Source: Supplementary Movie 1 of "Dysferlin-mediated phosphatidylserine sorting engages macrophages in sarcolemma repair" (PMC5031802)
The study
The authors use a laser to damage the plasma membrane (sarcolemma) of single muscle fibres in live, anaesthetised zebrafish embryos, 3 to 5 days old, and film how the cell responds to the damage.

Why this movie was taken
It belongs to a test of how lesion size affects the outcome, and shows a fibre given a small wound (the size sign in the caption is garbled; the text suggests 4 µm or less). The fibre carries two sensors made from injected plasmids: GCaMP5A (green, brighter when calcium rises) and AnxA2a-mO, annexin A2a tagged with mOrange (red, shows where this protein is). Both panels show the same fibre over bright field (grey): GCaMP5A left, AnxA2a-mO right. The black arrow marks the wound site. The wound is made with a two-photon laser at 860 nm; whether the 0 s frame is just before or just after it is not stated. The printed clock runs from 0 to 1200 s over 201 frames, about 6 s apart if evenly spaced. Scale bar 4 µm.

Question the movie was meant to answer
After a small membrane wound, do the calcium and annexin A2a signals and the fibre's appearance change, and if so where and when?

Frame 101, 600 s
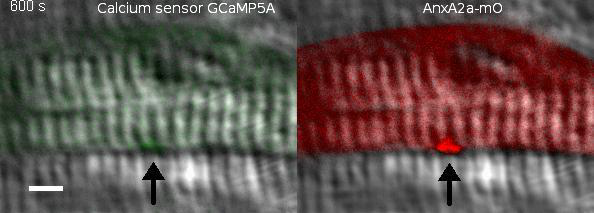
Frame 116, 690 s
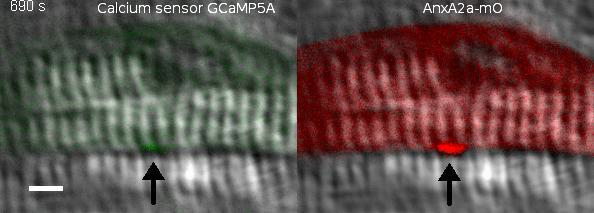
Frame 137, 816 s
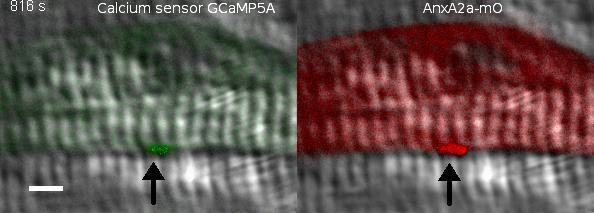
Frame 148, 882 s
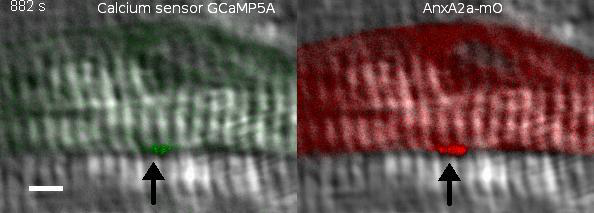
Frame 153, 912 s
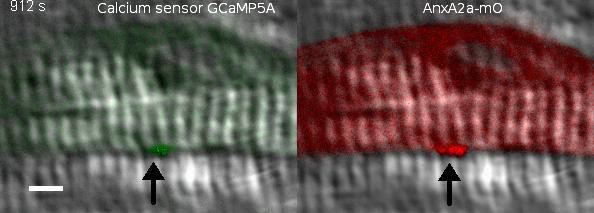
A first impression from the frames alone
Late step: GCaMP5A rises in the plug while annexin A2a signal falls. Seen: after fading to a faint smear, GCaMP5A in the plug becomes several times stronger within roughly 30 s near 770 s and stays high to the end, while AnxA2a-mO in the plug drops and the cytoplasm is unchanged. Opposite changes argue against bleed-through. Inference: possibilities include renewed calcium entry or exposure of the plug interior to extracellular calcium, with annexin released or cleaved; a change from intracellular to extracellular-facing membrane; loss of energy transfer from GCaMP5A to mOrange; or a tilt of the plug. The sustained, confined signal fits sensor trapped in plug material that has become permanently exposed to high calcium, with the fibre itself sealed beneath. That reading is a guess, but it would make the jump a sign of the plug being excluded from the cytosol.

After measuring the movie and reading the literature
Late calcium-sensor rebound inside one muscle wound plug
In one zebrafish muscle fibre, about 13 minutes after a small laser wound and long after the first calcium signal had ended, the calcium sensor lit up again within about 20 seconds in part of the annexin plug and stayed lit while the fibre interior hardly changed.

This rests on one event in one fibre, and the tests that would settle its cause (chelator, impermeant dye, z-stack, calcium-insensitive control) cannot be run on the film.

A muscle fibre given a small laser wound lets calcium in and gathers annexin A2a into a plug at the hole. The first calcium signal ends near 190 s. From 300 to 750 s the plug still looks faintly green, but that green follows annexin red with a steady slope of about 0.2, the ratio also seen in the cytoplasm, so most of it is probably bleed-through, which the authors admit for another figure. At 767 s green rises over about 20 s in the half beyond the arrow and stays up, sagging slowly, for the remaining 7 min. The step is about four times the largest in control boxes.

The first reader was right about the event, time and place. Raw green only doubles. After correction it starts near zero, though a small excess in mid-plug and a small lead-in mean that low calcium before the step is not excluded. The annexin drop is 12% in the plug mean and about 5% in a wider box, so much of it is redistribution. Left of the plug the fibre edge flashes for three frames, with red flat, and a weak halo appears on the right; the flash is brief and may be shaped by video compression.

Green peaks where red rises, which speaks against loss of energy transfer, although the two changes overlap in part. The image plane did not move. My best guess is renewed local calcium access to sensor held in the plug (about 50%); a shape change in the single plane is the main rival (about 25%). Permanent exclusion of the plug from the cytosol is untested.

Against generality: the only other calcium movie, a large wound, shows a bright bulge that rises slowly, without a step, before the cell dies. In a third movie patch green rose in a fibre with no listed calcium sensor, though saturation and a nearby GFP macrophage spoil it as a control.

The paper's Supplementary Fig. 1 reports the end state, calcium left in the patch at 1,200 s. What remains new is the timing in this one fibre: a rebound and not a residue. Later papers describe annexin plugs that seal first and are shed or extruded later; a link to this event is speculation. Repeating the small wound with a dye, a chelator and z-stacks would test it.

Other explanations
1. Shape change or tilt brings different plug material into the single plane (about 25%). For: green centre moves from about 153 to 159 px and red redistributes at the same time. Against: no whole-plane shift, no bright-field change beyond control, and the flash would need a separate cause.

2. Calcium released from a trapped store in the plug (about 10%). For: sharp local onset. Against: 7 min of signal is long for a small store (inference).

3. mOrange photochemistry or changing bleed-through (about 8%). For: Movie 3 patch green rises at 31-33 min without a listed sensor in that fibre. Against: there red is display-saturated and a GFP macrophage is adjacent; in the main movie the ratio was stable for about 450 s and then doubled.

4. Loss of energy transfer from GCaMP5A to mOrange (about 3%). For: green gain and red loss overlap at x=148-160. Against: peak gain lies where red rises.

5. Another cell covering the plug (about 3%). Against: none seen arriving in the frames viewed.

Annexin cleavage or shedding is an untested add-on; the total red fall at the step is only about 5%.

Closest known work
NEAREST: PMC5031802 (source; opened, passages and Supplementary Fig. 1). Same: patch-restricted calcium at 1,200 s after a small wound. Left as new: the timing in this one fibre, an interval without clear calcium signal followed by a rapid rise near 767 s.

PMC13374510 (opened, passages): annexin A11 plug limits permeability, then ESCRT-III arrives later and the plug is extruded. Same: a late step after sealing. Differs: human cell lines; no plug calcium measurement in the passages read.

PMC11398502 (opened, passages): annexin scab, calpain cleavage, shedding over 5-10 min; high vesicle calcium inferred from annexin. Differs: cultured cells, no calcium time course of the scab in the passages read.

PMC8877144 (opened, passages): annexin cap in human myotubes, part facing outside after resealing. Differs: annexins only, about 1-2 min.

PMC7817837 (opened, passages): GCaMP rise confined to expanding blebs. Differs: no wound, no plug.

Search only, not opened: PMC7409186, PMC10831942, PMC7565960.

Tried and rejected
Steady bleed-through as cause of the step: rejected, ratio doubles; it explains most of the earlier smear. Drift, whole-plane focus shift, splice: not supported. Red clipping: cannot create the green step. Energy-transfer loss: disfavoured, not excluded, since gain and loss overlap in part. Bright-field bleb at the step: looked for, within control range, so not shown. Abrupt step in Movie 2: not found. Steady annexin-green opposition in Movie 2: not found, mostly positive correlation. Movie 3 as a clean bleed-through control: unusable, saturated red and adjacent GFP macrophage. Searches for calcium-loaded blebs after toxin damage and for the 2012 zebrafish dysferlin paper did not return them.

